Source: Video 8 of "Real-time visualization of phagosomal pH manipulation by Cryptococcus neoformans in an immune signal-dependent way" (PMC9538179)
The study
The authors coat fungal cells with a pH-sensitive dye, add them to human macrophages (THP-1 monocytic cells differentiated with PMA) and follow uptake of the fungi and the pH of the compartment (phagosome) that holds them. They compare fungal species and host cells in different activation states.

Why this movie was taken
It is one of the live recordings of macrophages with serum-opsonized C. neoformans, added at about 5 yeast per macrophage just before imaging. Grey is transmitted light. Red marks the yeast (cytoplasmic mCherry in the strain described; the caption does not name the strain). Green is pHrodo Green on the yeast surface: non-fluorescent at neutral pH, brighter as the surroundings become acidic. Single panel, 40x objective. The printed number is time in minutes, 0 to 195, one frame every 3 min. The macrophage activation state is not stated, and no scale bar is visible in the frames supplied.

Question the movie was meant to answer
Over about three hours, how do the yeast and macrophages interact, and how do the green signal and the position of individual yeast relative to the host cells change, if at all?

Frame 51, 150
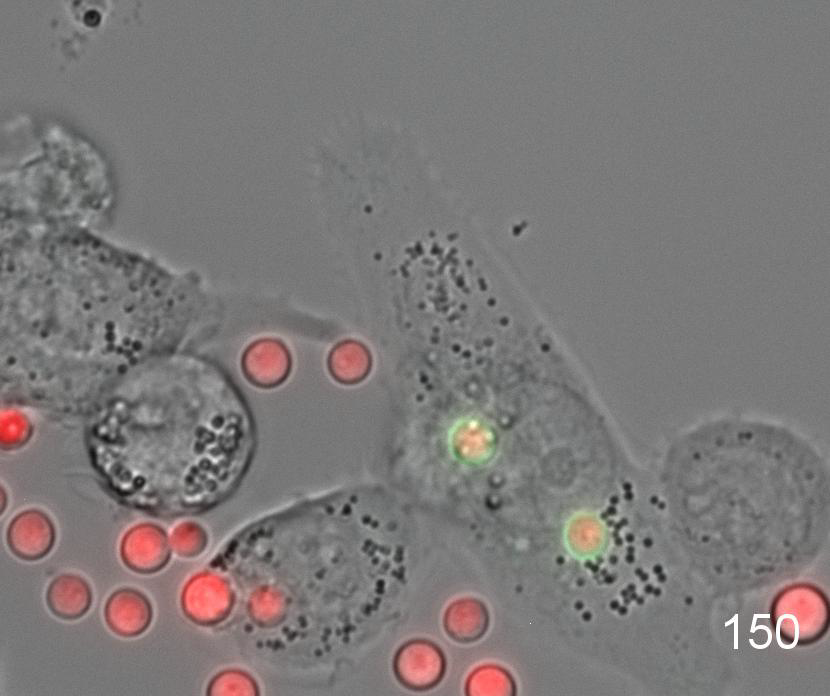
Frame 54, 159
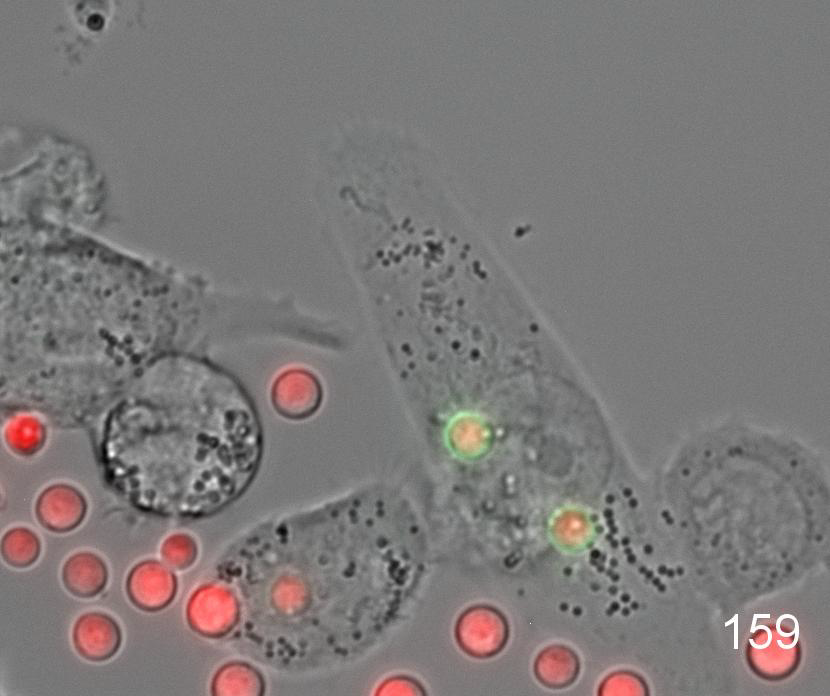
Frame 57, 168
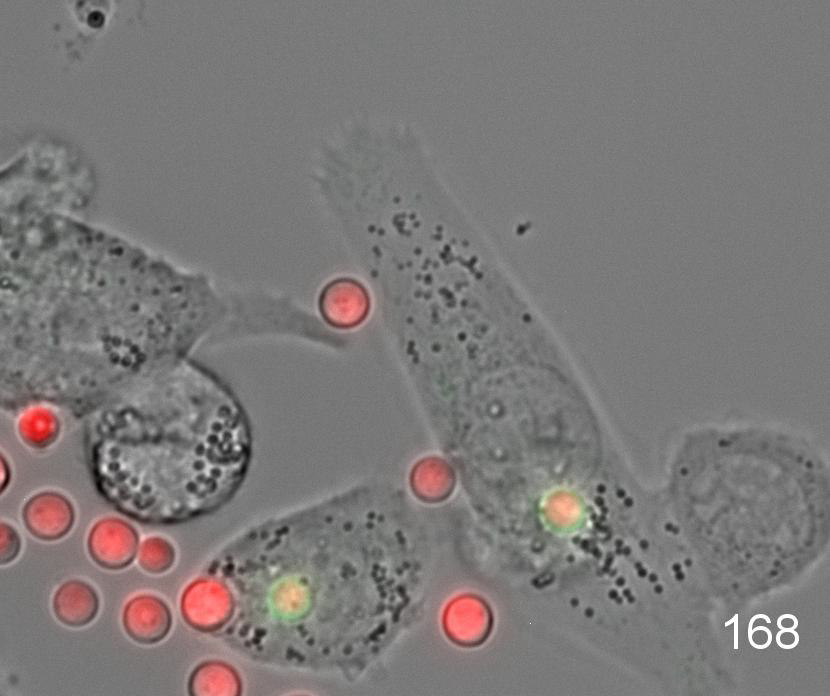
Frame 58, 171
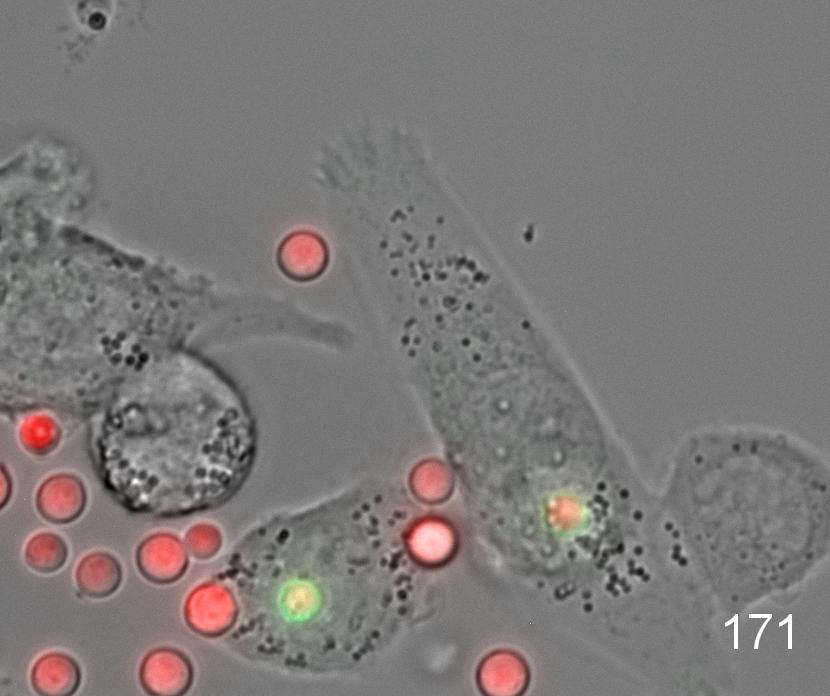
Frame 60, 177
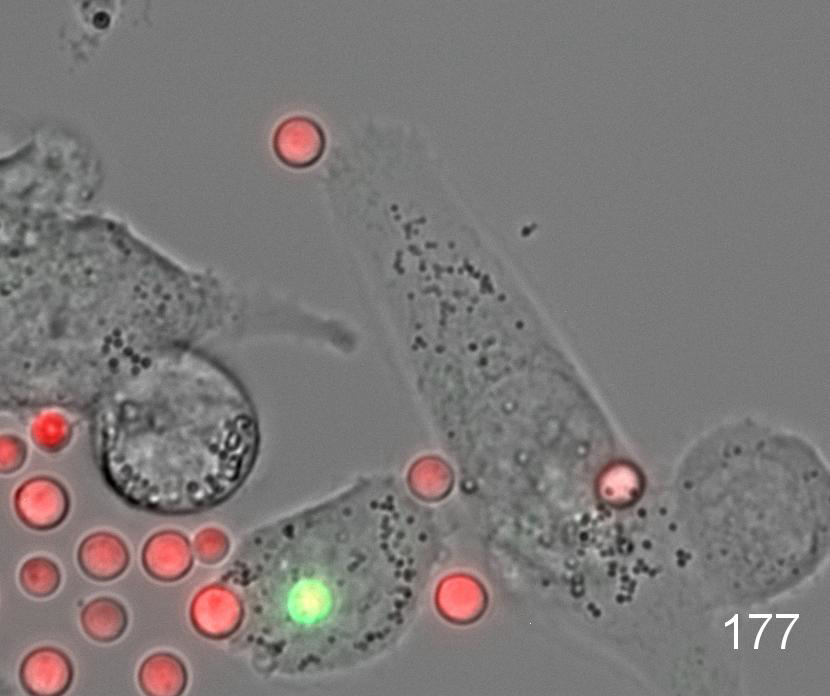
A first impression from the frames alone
One macrophage probably releases two acidified yeast about 9 min apart, last acidified first out. Frames: the phagosome that gained pHrodo second (clear from about 132-135 min) loses it between 162 and 165 min. The one that gained it first (about 105-108 min) loses it between 171 and 174 min. They were detectably acidic for roughly 30 and 65 min, so time in acid does not predict exit, yet the exits cluster. Established: non-lytic exocytosis of Cryptococcus occurs, and exits can be single or sequential. Inference: a host-wide trigger (calcium, cortical actin change, membrane tension) could act on both compartments, or the first exit could prime the second. Two events in one cell can also coincide by chance.

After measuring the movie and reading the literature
Macrophage expels two acidified yeast minutes apart
In one human macrophage, both of its acidified fungal cells lost their acid signal and moved to the cell's edge about nine minutes apart, which the authors already present as two expulsions; whether the two exits are linked was not tested.

What could not be tested comes first. These movies have no z-stack, membrane marker or frames faster than 3 min, and only one macrophage with two exits. Complete detachment, the order of acid loss and opening, and any link between the exits are therefore untested.

The long macrophage holds two red yeast that turn acid about 24 min apart, the lower from 105-108 min and the upper from 129-132. The upper, acidified later, goes from its brightest green to baseline between 162 and 165 min; the lower does so between 171 and 174. The reader's timing and order are right: 9 min apart, bounds 6 to 12, for 2 of 2 acidified yeast in 1 macrophage. A third acidified yeast, in the neighbouring cell, stays in and brightens in the same frames, which rules out bleaching.

Expulsion is the best reading. Each yeast keeps its red and moves at the moment of loss, and the host keeps its outline. The upper then sits beside the cell to 195 min. The case for the lower is weaker: it stays attached at the margin and looks larger afterwards, and dark rims also occur in a yeast overlying the cell before any green.

The authors already report it. The Video 8 caption names two instances of non-lytic exocytosis right after loss of fluorescence, and the Discussion says they were the only two seen. Interval, order and a common trigger are not discussed in the passages read. The upper yeast is at maximum green in its last frame inside, so neutralisation before exit is not resolved here. Sudden marker loss at expulsion was shown with dextran in 2010.

The pairing does not show coupling. An interval this short arises by chance in 19-26% of cases, and the later-acidified yeast leaves first in 37%. In Videos 1-5, 0 of 5 show an exit in the sampled frames, and three hosts keep two green yeast to the end, so double exit is 1 of 4 such hosts. Two yeast cannot show that time in acid is irrelevant.

A coarse patch near the upper yeast at 144 min suggested a host event. The measurement is mixed: texture nearer the lower yeast was rising earlier and fell at 144 min, and high texture also occurs at 0-15 min without an exit. I give a shared trigger or priming 25% and this reading 10%.

Verdict: a correct observation, already displayed by the authors, with an untested idea of coupling added.

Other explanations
1. Common host event (about 15%). For: positive high-pass texture in the segment at A rises from 1.52 at 141 to 2.64 at 144 min, and the segment nearer B reaches about 4.0-4.25 at 159-165; by eye a coarse patch appears at A and later involves B. Against: the segment nearer B was already rising from about 1.9 at 99 to 3.6 at 141 and fell to 2.66 at 144, so a travelling wave is not shown; the segment above A also rises at 144-147; A's segment falls back to 1.92 at 153; the kymograph is also high at 0-15 min with no exit; droplets contaminate the measure; the first exit comes about 20 min later. A ruffle, overlying fragment or focus change fits as well.

2. First exit primes the second (about 10%). For: order only. Against: no linking signal seen.

3. Neutralised in place, yeast still inside (about 5% A, 15% B). For B: it starts over the cell body, stays attached, and dark rims also occur in a non-green yeast overlying the cell. Against: both jump to the margin at loss.

4. Drifting replacement (about 5%). For: free yeast pass often, one larger yeast lies below A at 171 min, and B looks larger afterwards. Against: the inside yeast, red included, would have to vanish in the same frame; A matches in area (1,745 against about 1,640-1,760).

5. Bleaching or display artefact: excluded by the brightening third yeast.

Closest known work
Nearest: PMC9538179 itself (opened): same movie, same two expulsions, same loss of pHrodo. Left over: only the measured interval, the order, and the fact that A is at maximum green in its last inside frame.

PMC2920849 (opened by passages): dextran is lost suddenly and simultaneously with expulsion, taken as fusion with the plasma membrane; this resembles the one-frame loss here. It also finds that flashes per phagosome do not change with 1-4 phagosomes per cell (P = 0.45), which is not a test of coupled exit.

PMC9302974 (opened by passages): times and intervals of exit events pooled by experiment, described as stochastic; not pairs in one host.

PMC7046190 (opened by passages): scores cells with 'at least one' event; no intervals.

PMC10019626 (opened by passages): expulsion timing and yeast number; no pairwise interval found.

PMC11050866 (opened by passages): pHrodo yeast and vomocytosis; no paired exits found.

Smith 2015, Stukes 2014 and Nicola 2011 are cited by the source; searches did not return them and I did not read them.

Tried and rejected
Bleaching or display reset (third yeast brightens). Repeated frames (none). Drift registration and third-yeast tracking (failed). Rim darkness as proof of being outside (also seen in a non-green yeast overlying the cell). Clustering as evidence of coupling (19-34% by chance). A travelling texture wave (segment nearer B rises before A's, then falls at 144 min). 'Time in acid does not predict exit': two yeast are no test.

